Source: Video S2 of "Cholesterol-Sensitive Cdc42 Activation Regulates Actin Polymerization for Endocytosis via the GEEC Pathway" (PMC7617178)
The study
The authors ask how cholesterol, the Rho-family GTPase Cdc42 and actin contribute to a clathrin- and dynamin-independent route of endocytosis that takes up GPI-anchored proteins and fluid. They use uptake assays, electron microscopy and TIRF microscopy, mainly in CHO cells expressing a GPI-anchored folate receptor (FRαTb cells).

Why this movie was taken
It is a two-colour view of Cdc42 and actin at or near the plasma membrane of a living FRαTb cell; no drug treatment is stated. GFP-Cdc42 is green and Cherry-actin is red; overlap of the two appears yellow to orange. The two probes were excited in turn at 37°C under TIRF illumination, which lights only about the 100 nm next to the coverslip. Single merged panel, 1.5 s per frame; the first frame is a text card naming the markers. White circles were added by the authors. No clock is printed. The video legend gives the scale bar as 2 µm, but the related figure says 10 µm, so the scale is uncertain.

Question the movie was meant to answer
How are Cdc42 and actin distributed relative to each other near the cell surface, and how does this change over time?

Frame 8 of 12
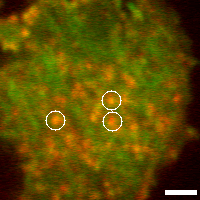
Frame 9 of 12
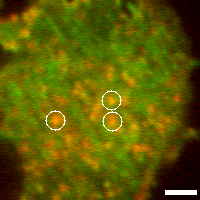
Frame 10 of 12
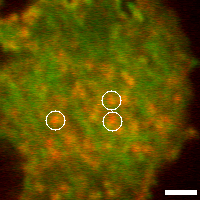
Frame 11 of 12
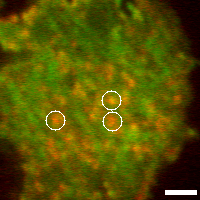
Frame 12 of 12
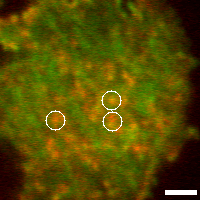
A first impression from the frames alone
An uncircled membrane patch gains Cdc42 without gaining actin. Seen: a patch only mildly Cdc42-rich at frame 10 becomes larger and clearly richer in GFP-Cdc42 at frame 11 and stays rich at frame 12, with no matching gain of Cherry-actin. The rise across the whole membrane in the same step is only a few per cent (earlier note). Known: membrane moving closer to the glass in TIRF should raise both probes. Inference: Cdc42 is recruited to or clusters in this membrane ahead of actin, or without it. If actin followed after the movie ended, this would be a Cdc42-first site of the kind the circled foci do not show. A Cdc42-bearing vesicle arriving under the membrane is an alternative.

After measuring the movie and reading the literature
Uncircled Cdc42 brightening not separable from flicker
One Cdc42-rich spot under one cell brightens by about 14% in the Cdc42 channel with no rise in actin, but rises as large occur at 10 to 26 other places in every step and the movie ends one frame later, so it cannot show Cdc42 arriving without or ahead of actin.

Does a patch of ventral membrane gain Cdc42 without actin, and does that suggest Cdc42 comes first? Three tests could not be run: what actin does here later (the movie ends one frame after the rise), a neutral membrane marker, and a second Cdc42/actin cell. The evidence is one patch in one cell.

Seen. Relative to its surroundings, GFP-Cdc42 at x 131, y 134 goes from 1.20 in frame 10 to 1.37 in frames 11 and 12; Cherry-actin stays at 1.00-1.06. The bright area more than doubles. The first reader's description of frames 10-12 is right.

Left out by that description. The site was at the 98th percentile of the cell over frames 3-10. Its raw level at frame 11 equals frames 3 and 9, and frame 10 is a dip in a dim frame. It looks like a rebound with overshoot, not an arrival.

Is it more than flicker? In every step 10-26 loci rise as much and 13-23 fall as much. Of 125 such rises, 23 (18%) hold at the next frame, as in shuffled frames (18.9 +/- 3.3%). Three results point the other way. By high-threshold area only this patch and one other locus in the movie reach its value, both in this step. The last frame pair has somewhat more record-high loci than other pairs. Among 23 Cdc42-rich sites, held gains about this large are rare (3 of 184 site-steps reach 0.155; this one has 0.150). So a real local gain keeps about 0.2.

Does actin matter? GFP and actin steps correlate weakly (r -0.02 to 0.10). Averaged over 83 GFP rises, actin is up by 0.026 in the same frame, above random positions (p<0.002), and does not grow over 6 s. That may be weak coupling or crosstalk; it gives no lag. A single green-only step is thus usual, and no Cdc42-first rule appears.

Video S1 (1 of 1 comparable movies) shows similar GFP rises without a red rise, 35-67% of them per step, but its red is cargo.

The paper's Fig. 6F shows this cell as co-enriched dynamic puncta and plots no time course. The nearest work opened finds CDC42 and F-actin rising together from about -9 s (PMC5943408); Cdc42 waves without actin are known in drug-treated mast cells (PMC11378572).

Verdict. The brightness change is in the pixels; as a distinct event it is not separable from the movie's flicker (about 0.72, inferred). Cdc42 recruited ahead of or without actin is not supported. Low interest.

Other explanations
(1) Real local Cdc42 gain without a matching actin gain: about 0.2. For: held, broad, unusual among rich sites. Against: held fraction at chance, commonplace over the cell, stable actin punctum about 8 px away (x=133,y=126).
(2) Cdc42 ahead of actin, a subset of (1): about 0.03. At this site 1 frame follows, so untestable. Across 83 other GFP rises (steps from frames 3-8), local actin is up by +0.026 at once, then +0.028, +0.013, +0.022, +0.021 over the next 6 s; random positions give about 0.000 (95% range about +/-0.015-0.019), p<0.002 at lag 0. That is a small actin rise in the same frame that does not grow: average weak coupling or green-to-red crosstalk, no lag. It goes against my statement that the channels are independent, and against Cdc42-first as the rule. GFP falls (88) give -0.009.
(3) Cdc42-bearing vesicle: about 0.05; not excluded without a cargo or membrane marker.
(4) Membrane nearing the glass: about 0.02; actin should rise, though the channels were taken in turn.
(5) Global brightness change (cell GFP +5%): contributes to what the eye sees, not to the local ratio.

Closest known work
Nearest: PMC5943408 (opened): at cargo-defined CLIC/GEEC sites CDC42 and F-actin both begin to rise at about -9 s, correlated (r about 0.6). Same pathway; differs in being averaged over hundreds of scission-aligned events. PMC11378572 (opened): active-Cdc42 waves continue without detectable LifeAct waves in cytochalasin-treated mast cells; so Cdc42 without actin is known, in a different cell and with drug. PMC4712783 (opened): transient GRAF1 assembly at Cdc42-enriched membrane sites with a local loss of Cdc42. PMC7617178 (source, opened). PMC12864879 (abstract only): curvature-driven Cdc42/FBP17/N-WASP clustering before actin nucleation in vitro. Left as new: nothing established; at most one unexplained event.

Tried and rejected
Drift and focus (shifts at most about 0.35 px). Saturation (negligible). Circle overlays (masked). Actin following GFP rises elsewhere, with random-position control: small same-frame rise, not growing. Total held rises versus shuffle, downgraded as biased. Video S1: 6-39 rises >=0.17 per step at r=4, 35-67% without a red rise. A pure noise estimate is not possible: raw frames are lacking and the display is rescaled with green background at zero.

